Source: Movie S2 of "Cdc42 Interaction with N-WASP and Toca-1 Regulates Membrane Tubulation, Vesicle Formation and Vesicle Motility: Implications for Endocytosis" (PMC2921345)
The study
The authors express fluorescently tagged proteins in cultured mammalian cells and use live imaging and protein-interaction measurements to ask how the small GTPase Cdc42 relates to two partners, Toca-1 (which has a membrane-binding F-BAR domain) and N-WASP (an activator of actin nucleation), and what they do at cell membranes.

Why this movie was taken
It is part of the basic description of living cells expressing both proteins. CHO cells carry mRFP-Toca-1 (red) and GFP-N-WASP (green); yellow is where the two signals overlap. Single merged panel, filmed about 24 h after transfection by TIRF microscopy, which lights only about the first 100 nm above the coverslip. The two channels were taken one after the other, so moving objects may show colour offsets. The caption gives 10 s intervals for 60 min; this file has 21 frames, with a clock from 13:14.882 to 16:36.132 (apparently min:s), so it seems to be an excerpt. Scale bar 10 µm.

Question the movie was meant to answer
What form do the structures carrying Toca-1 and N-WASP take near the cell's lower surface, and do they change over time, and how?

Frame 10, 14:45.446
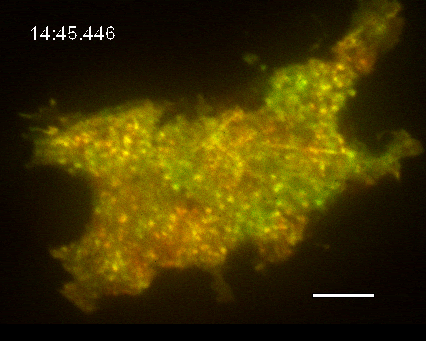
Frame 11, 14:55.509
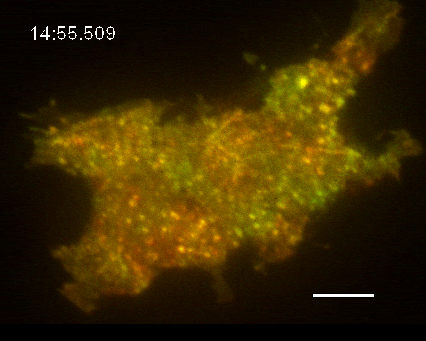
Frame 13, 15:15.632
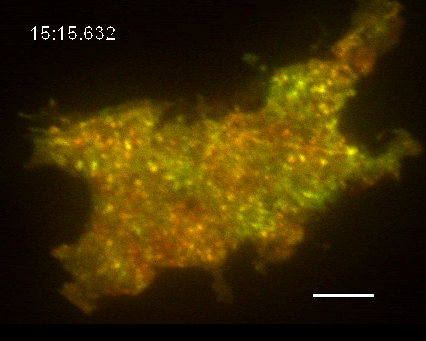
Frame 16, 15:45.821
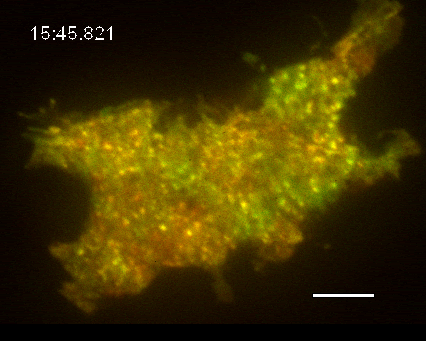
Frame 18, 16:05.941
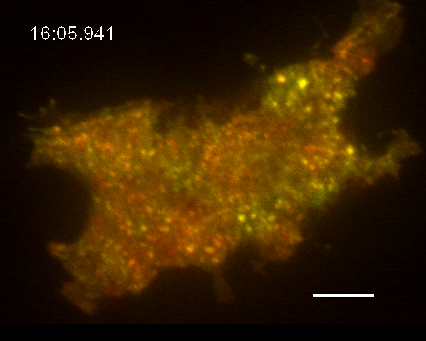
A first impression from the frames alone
One membrane site repeatedly gathers large Toca-1/N-WASP clusters. Clusters strong in both markers stand out at nearly the same spot at 14:55, 15:35 and 16:05, and a shifted cluster remains to 16:26, with dim, N-WASP-rich signal between bursts. My notes place the first three within about 0.3 µm, and the 15:35 rise survives normalisation to the cell average. Recurrence while most puncta are replaced suggests a lasting platform, such as an endocytic hot spot, a PIP2 domain or a Cdc42 feedback zone. Repeated vesicle docking fits equally well. Three bursts cannot establish a rhythm.

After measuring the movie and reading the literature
Membrane spots that repeatedly gather Toca-1 and N-WASP
In one filmed cell, large clusters of two proteins that shape membrane and trigger actin assembly brightened three times within about a quarter of a micrometre of one place on the underside; across that cell spots came back after fading about 2.5 times as often as a model with fixed bright areas plus random spots predicts.

Toca-1 bends membrane and N-WASP triggers actin assembly; the authors filmed both on the underside of one CHO cell. What caused the pattern below is untested: no clathrin, dynamin, Cdc42-activity or depth control was filmed with it, and there is no second TIRF movie.

The observation is there, in 3 of 3 named bursts in that one cell. At frames 11, 15 and 18 a cluster strong in both colours lies within about 0.2 um of the same point; in frames 14, 16 and 17 the green excess falls to a third or less of the burst value. A weaker episode precedes it at frame 8.

The movie misleads in one way. Each frame appears stretched to its own brightest pixel, so when this cluster is brightest the rest of the cell looks dimmer and redder. Dividing by the cell median cancels this and the bursts remain; the surrounding lobe does not brighten. The supposed N-WASP-rich state between bursts is not a change either: the green/red ratio is about the same in bright and dim frames.

Is it more than chance? For this site, barely. Against local spot density p is 0.003 at the best-matched setting but not significant at low thresholds. If fixed bright areas are kept and the rest is shuffled, p is 0.04-0.12. The cell as a whole gives firmer evidence: spots return within 0.3 um after fading in 142 of 2975 pairs, 4.8%, against 0.9% at shifted positions and 1.7-1.9% in the stricter shuffle, whose highest run was 2.9%. Leaving out the two strongest sites changes nothing. The confocal movies do not repeat it clearly: weak in S1, inconsistent in S3; they cannot test the lower surface.

The best reading, a little under even odds, is that preferred membrane places re-nucleate these clusters, like clathrin hot spots on adherent surfaces. The paper finds clathrin and PIP2 probes on the vesicles. The main rival is traffic: vesicles of about 0.6 um moving 65 nm/s travel 0.6 um per frame, and clusters sit 0.6-0.8 um off in frames 12 and 19. A lasting structure moving in depth would also brighten both colours. Neither a rhythm nor a Cdc42 feedback zone is supported.

The text passages and figures I opened (1-4, 6, 7, S1, S3, S5) do not describe recurring sites; Fig 1Ca appears to use this movie to show a tubule. I judge it a modest new case of a known behaviour. The deciding test is the raw 60 min data, then 1 s TIRF with clathrin and dynamin, and epifluorescence for depth.

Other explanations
(1) Motile vesicles repeatedly passing or docking along favoured tracks or geometry (about 25%). For: measured motility about 65 nm/s (Fig 2Bf; about 60 in text) is 0.6 um per frame, as the offsets in frames 12 and 19; vesicles are about 0.6 um wide. Against: two density-based nulls give about 2 episodes, but neither models tracks. (2) A lasting bright structure moving in and out of the TIRF field, or tubule breakup (about 15%). For: red and green rise together (r=0.97), a spot lies near the site in every frame, non-burst contrast there is in the top 0.2% of pixels. Against: no tubule seen; lobe does not brighten. (3) Fixed bright area plus chance, picked afterwards (about 13%). For: surrogate runs reach 4 episodes. Against: cell-wide return exceeds all 25 surrogate runs. (4) Display stretch alone (<2%): excluded by ratios. (5) Cdc42 feedback or rhythmic patch: untested, no rhythm.

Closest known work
Nearest: PMC2731173 (opened, passages): clathrin pits forming one after another at one unresolved position ('hot spots', <500 nm) on adherent surfaces, and fluctuating plaques. Same: recurrence at one lower-surface position. Differs: clathrin/AP-2. Left as new: Toca-1 with N-WASP doing so, in one cell. PMC3062526 (opened, passages): repeated scission at larger clathrin structures; N-WASP, CIP4 and FBP17 around scission; Toca-1 not in the list. PMC7319585 (opened, passages): FBP17/CIP4 patches that abort and re-form nearby, Toca-1 suggested; nearby rather than the same point. PMC12864879 (opened, passages): curved membrane starts Cdc42/FBP17/N-WASP clustering in reconstitution; a possible mechanism only.

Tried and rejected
Drift and channel offset: too small. Display stretch: real but cancelled by ratio. Lobe-wide focus or bleaching change: absent. Rhythm: unsupported. Colour switch: absent. Unique site: rejected; a second site and a cell-wide excess exist. Simple frame-to-frame correlation: inflated by fixed features, so replaced by return after a dip and then by a static-map surrogate, which lowered the enrichment from about 5-fold to about 2.5-fold and the site to borderline. Limits: one cell, compressed 8-bit merged movie, clipped peaks, fine detail probably shared between colours by compression (inferred), so the two markers are not fully independent.

